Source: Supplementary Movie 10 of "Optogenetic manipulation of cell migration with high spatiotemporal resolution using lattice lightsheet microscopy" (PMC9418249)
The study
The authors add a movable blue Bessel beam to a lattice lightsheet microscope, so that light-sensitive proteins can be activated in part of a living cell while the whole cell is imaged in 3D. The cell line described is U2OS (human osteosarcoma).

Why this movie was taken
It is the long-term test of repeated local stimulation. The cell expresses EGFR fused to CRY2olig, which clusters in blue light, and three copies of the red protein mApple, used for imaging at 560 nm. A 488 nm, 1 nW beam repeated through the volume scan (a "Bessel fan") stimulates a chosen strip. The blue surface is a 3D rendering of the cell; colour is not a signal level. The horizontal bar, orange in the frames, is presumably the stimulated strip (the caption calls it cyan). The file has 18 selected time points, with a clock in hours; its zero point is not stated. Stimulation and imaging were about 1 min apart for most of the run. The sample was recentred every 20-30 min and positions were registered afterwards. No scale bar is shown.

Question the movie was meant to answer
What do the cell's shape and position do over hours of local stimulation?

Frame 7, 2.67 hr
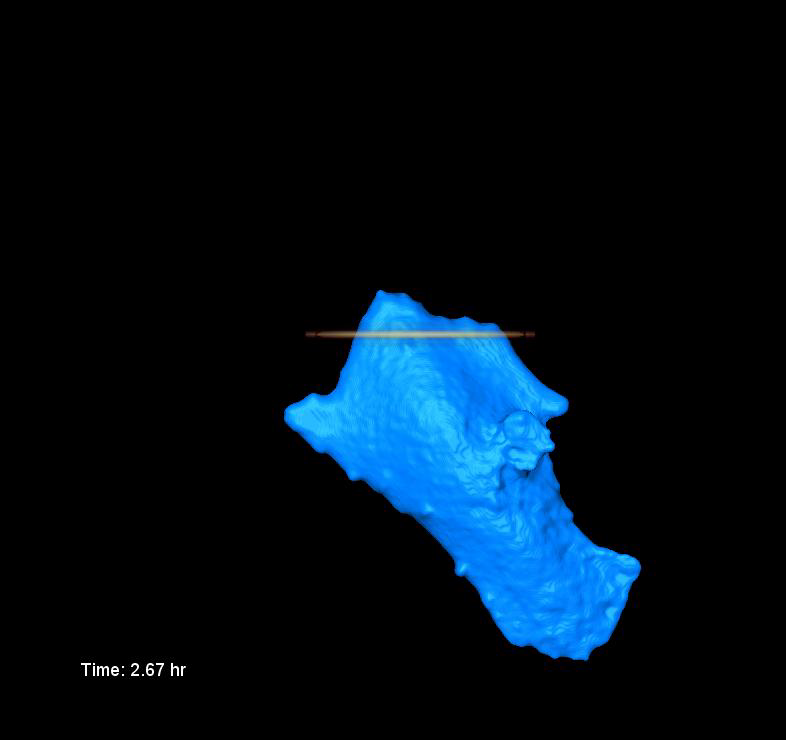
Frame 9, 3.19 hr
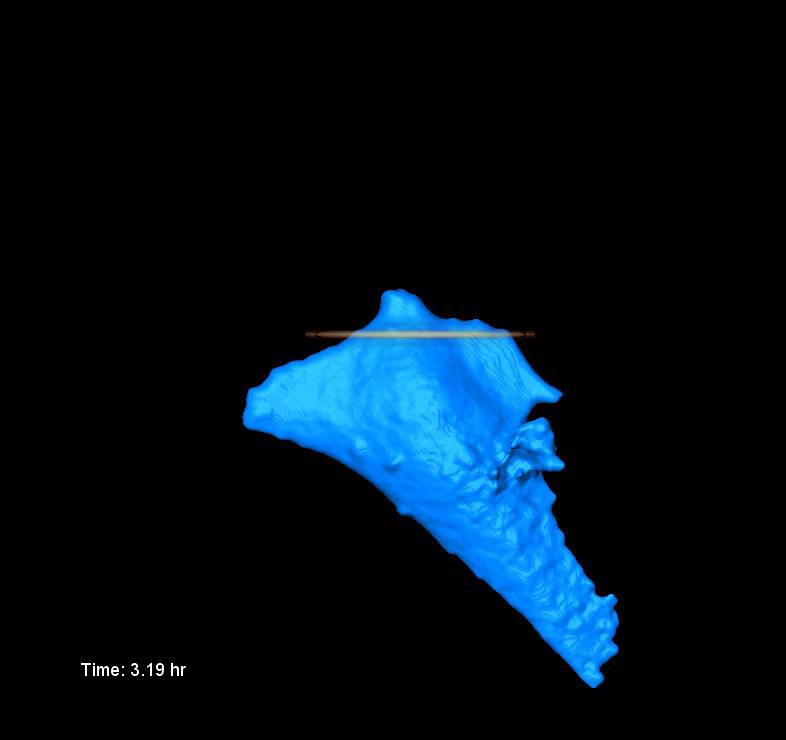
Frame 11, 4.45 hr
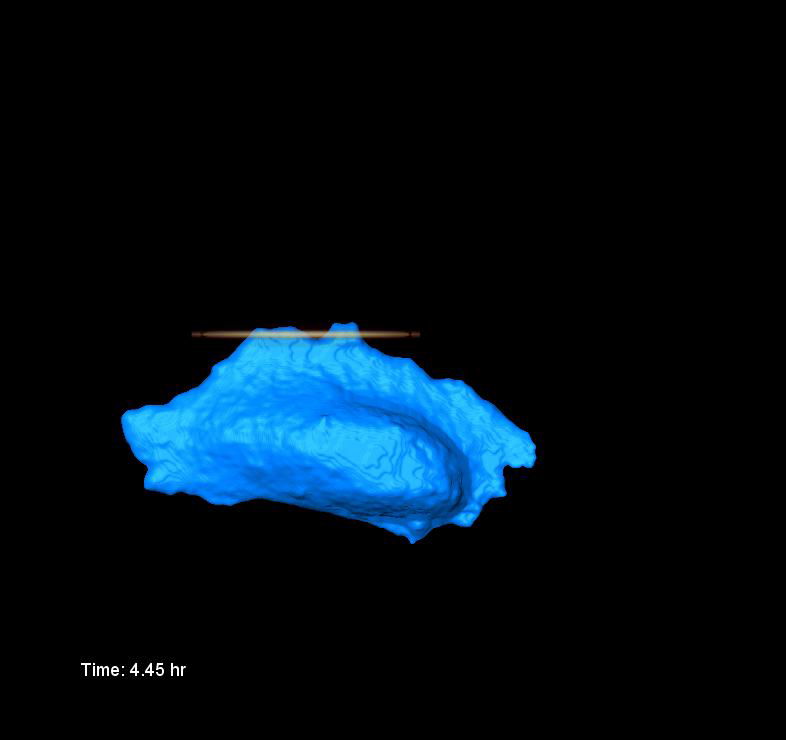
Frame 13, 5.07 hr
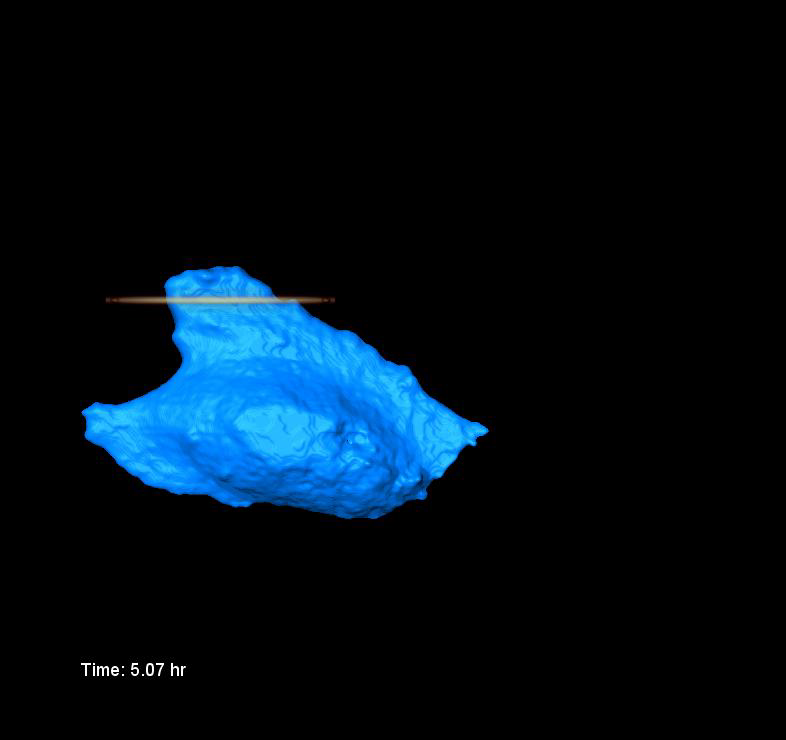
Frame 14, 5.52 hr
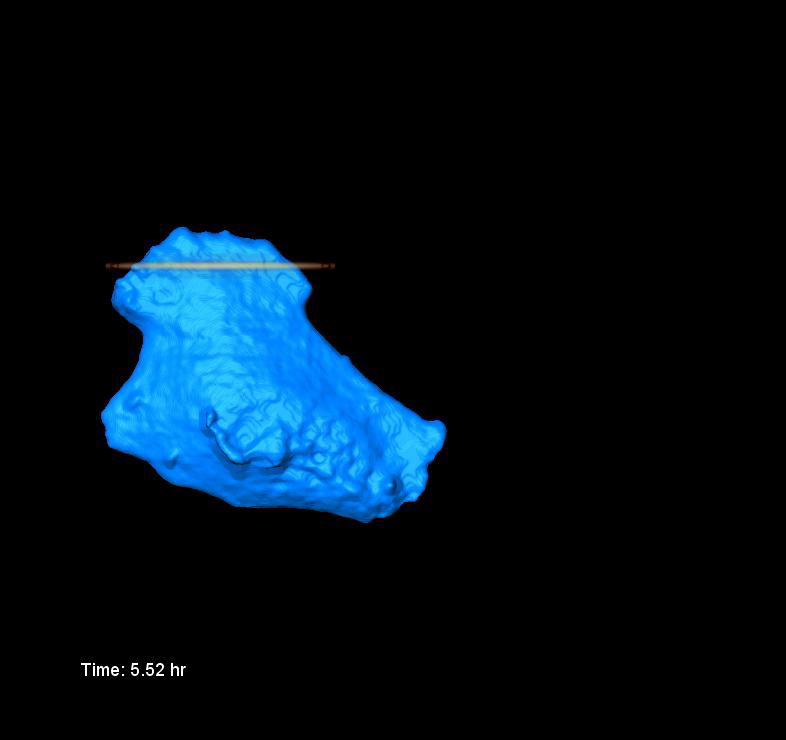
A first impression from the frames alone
Most of the body's travel runs along the strip, not across it. Seen: by 5.52 hr the central body has moved much farther sideways, parallel to the bar and toward the side lobe, than forward across the bar. Most of this comes after 3.62 hr, and the drawn strip itself shifts farther along its own axis than forward. A strip lit evenly along its length would be expected to bias movement across it, not along it. Inference: sideways travel may come from the side lobe acting as a second front, from uneven light along the beam, or from the cell's own polarity. Recentring and registration error are serious alternatives because the strip's sideways jumps fall in the same intervals.

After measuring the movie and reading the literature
Light-steered cell drifted sideways before moving forward
In the one cell filmed, lit along a strip for over six hours, the body really did move further along the strip than across it until 5.5 hours, then turned forward, so that by the end sideways and forward travel were about equal; why it went sideways is untested.

What is untested comes first: this is one cell, without an unlit control, a rotated strip or a polarity marker, so no cause can be shown. What can be shown is the path.

A crawling cell whose growth-factor receptor clusters in blue light was lit along a horizontal strip for over six hours. Such a strip should say 'go across me' and little about left or right. Yet to 5.52 hr the cell moved about 49 um left and 22 um forward. The observation is right for the frames the first reader saw, with two limits. Only about half of the sideways travel follows 3.62 hr. And the last four frames add 26 um forward and 5 um back, so the whole run gives about 44 um sideways and 48 um forward.

The main worry was that the cell was recentred by hand. The raw recording, Movie 9, allows a test. I found five recentrings from jumps between volumes. Debris outside the cell moved nearly the same amount in four of five; the event at stack 261-262 rests on the cell's own texture. Correcting for the jumps gives 47.5 um left and 26.7 um forward to frame 14. An error of about 103 px in the unmatched event would be needed to cancel the difference. The sideways leg is real.

Why sideways? At first the strip crosses only an upper-left process, the receptor signal brightens there, and the body moves up and left. Later a left lobe outside the strip leads, and then a broad front at the strip takes over. I tested whether motion follows the lit part over 15 steps. It does so better than straight forward (mean cosine 0.73 v 0.55; 11 of 15 steps), but a single constant up-left direction, fitted afterwards, does better still (0.81), and the sideways offset of the lit part barely predicts sideways steps (r = 0.16). So the cell's own lasting polarity and shape are the best reading, at about 55%, with plain wandering a strong rival. Uneven light is less likely because all planes are lit, though dose was not measured.

The paper shows this path in Fig. 5 and says direction changes at T = 265 min. It does not split travel along and across the strip. The nearest work opened shows hours-long realignment of cell polarity to a local light cue in RPE1 cells; polarity limits steering in neutrophils too. The finding is real, already visible in print, and ordinary for a migrating cell. Many cells, an unlit group, two strip orientations and measured dose would settle the cause.

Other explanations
1. Spontaneous or persistent wandering unrelated to light, about 25%. For: constant direction fits better than lit chord (0.81 v 0.73), 13/15 steps go left, the middle leg does not follow the light, one cell, no unlit control. Against: lit chord beats straight forward in 11/15 steps and step order matters (p = 0.013, 15 non-independent steps of one cell); signal stays brightest at the lit end in most raw frames, while the offset turns slightly right in dim frames 302-390, where segmentation is poor.
2. Uneven light along the strip, about 10%. For: dose along it not measured; the left lobe was clipped at the scanned edge around stacks 236-261. Against: all planes are lit by design, Movie 8 / Fig. 4b draw it across the whole cell, and the lit chord lies within the drawn bar at every step tested, so bar length does not change the result. The bar's sideways jumps most likely record recentring.
3. Recentring or registration error as main cause, about 5%. For: bar jumps share the intervals; one of five events has no debris match; forward travel in 10-14 is 4.4 um less in the movie than in the raw track. Against: four of five events confirmed by debris; an implausible error (about 103 px) in the fifth would be needed; authors say pauses were about 10 s.
Remainder, about 5%: other causes such as substrate or debris contact, untested.

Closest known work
Nearest opened: PMC8963884 (passages read). In RPE1 cells, local Cdc42 activation 90 deg from the Nucleus-Golgi axis reorients that axis to the light over 3-4 hr (19 cells, 26 controls). Same: hours of delay before the cell axis agrees with a local light cue. Different: Cdc42, a border region, many cells. Left as new here: only a single-cell split of travel along and across a strip.
PMC8595366 (opened, passages): local receptor activation reverses weakly polarised HL60 cells; strong rears resist. Same: existing polarity limits steering. Different: neutrophils in channels.
PMC10150694 (search opening only): competing fronts in neutrophils.
PMC3914813 (search opening only): a stabilised lamellipodium can take the lead.
PMC9418249 (source, opened): plots this very track.

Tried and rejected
Matching Movie 10 to Movie 9 at the nominal one stack per minute gave poor overlap and an apparent forward discrepancy of 149 v 48 px over frames 10-14. Letting time float, the best raw stack was progressively earlier than its label (34 stacks by frame 18, 54 for the poor match at frame 16) and the gap shrank to 76 v 48 px, so I do not report a registration fault. A check returned nothing and was rerun. Clock inconsistency, by eye: Movie 8 labels similar shapes at 6 s per stack while Movies 9 and 10 use about 1 min; speeds carry this caveat, directions do not. Dim raw segmentation after stack 300 was not used for the track. My first draft said the early and late legs follow the lit part; a check weakened that, since a constant direction fits better.

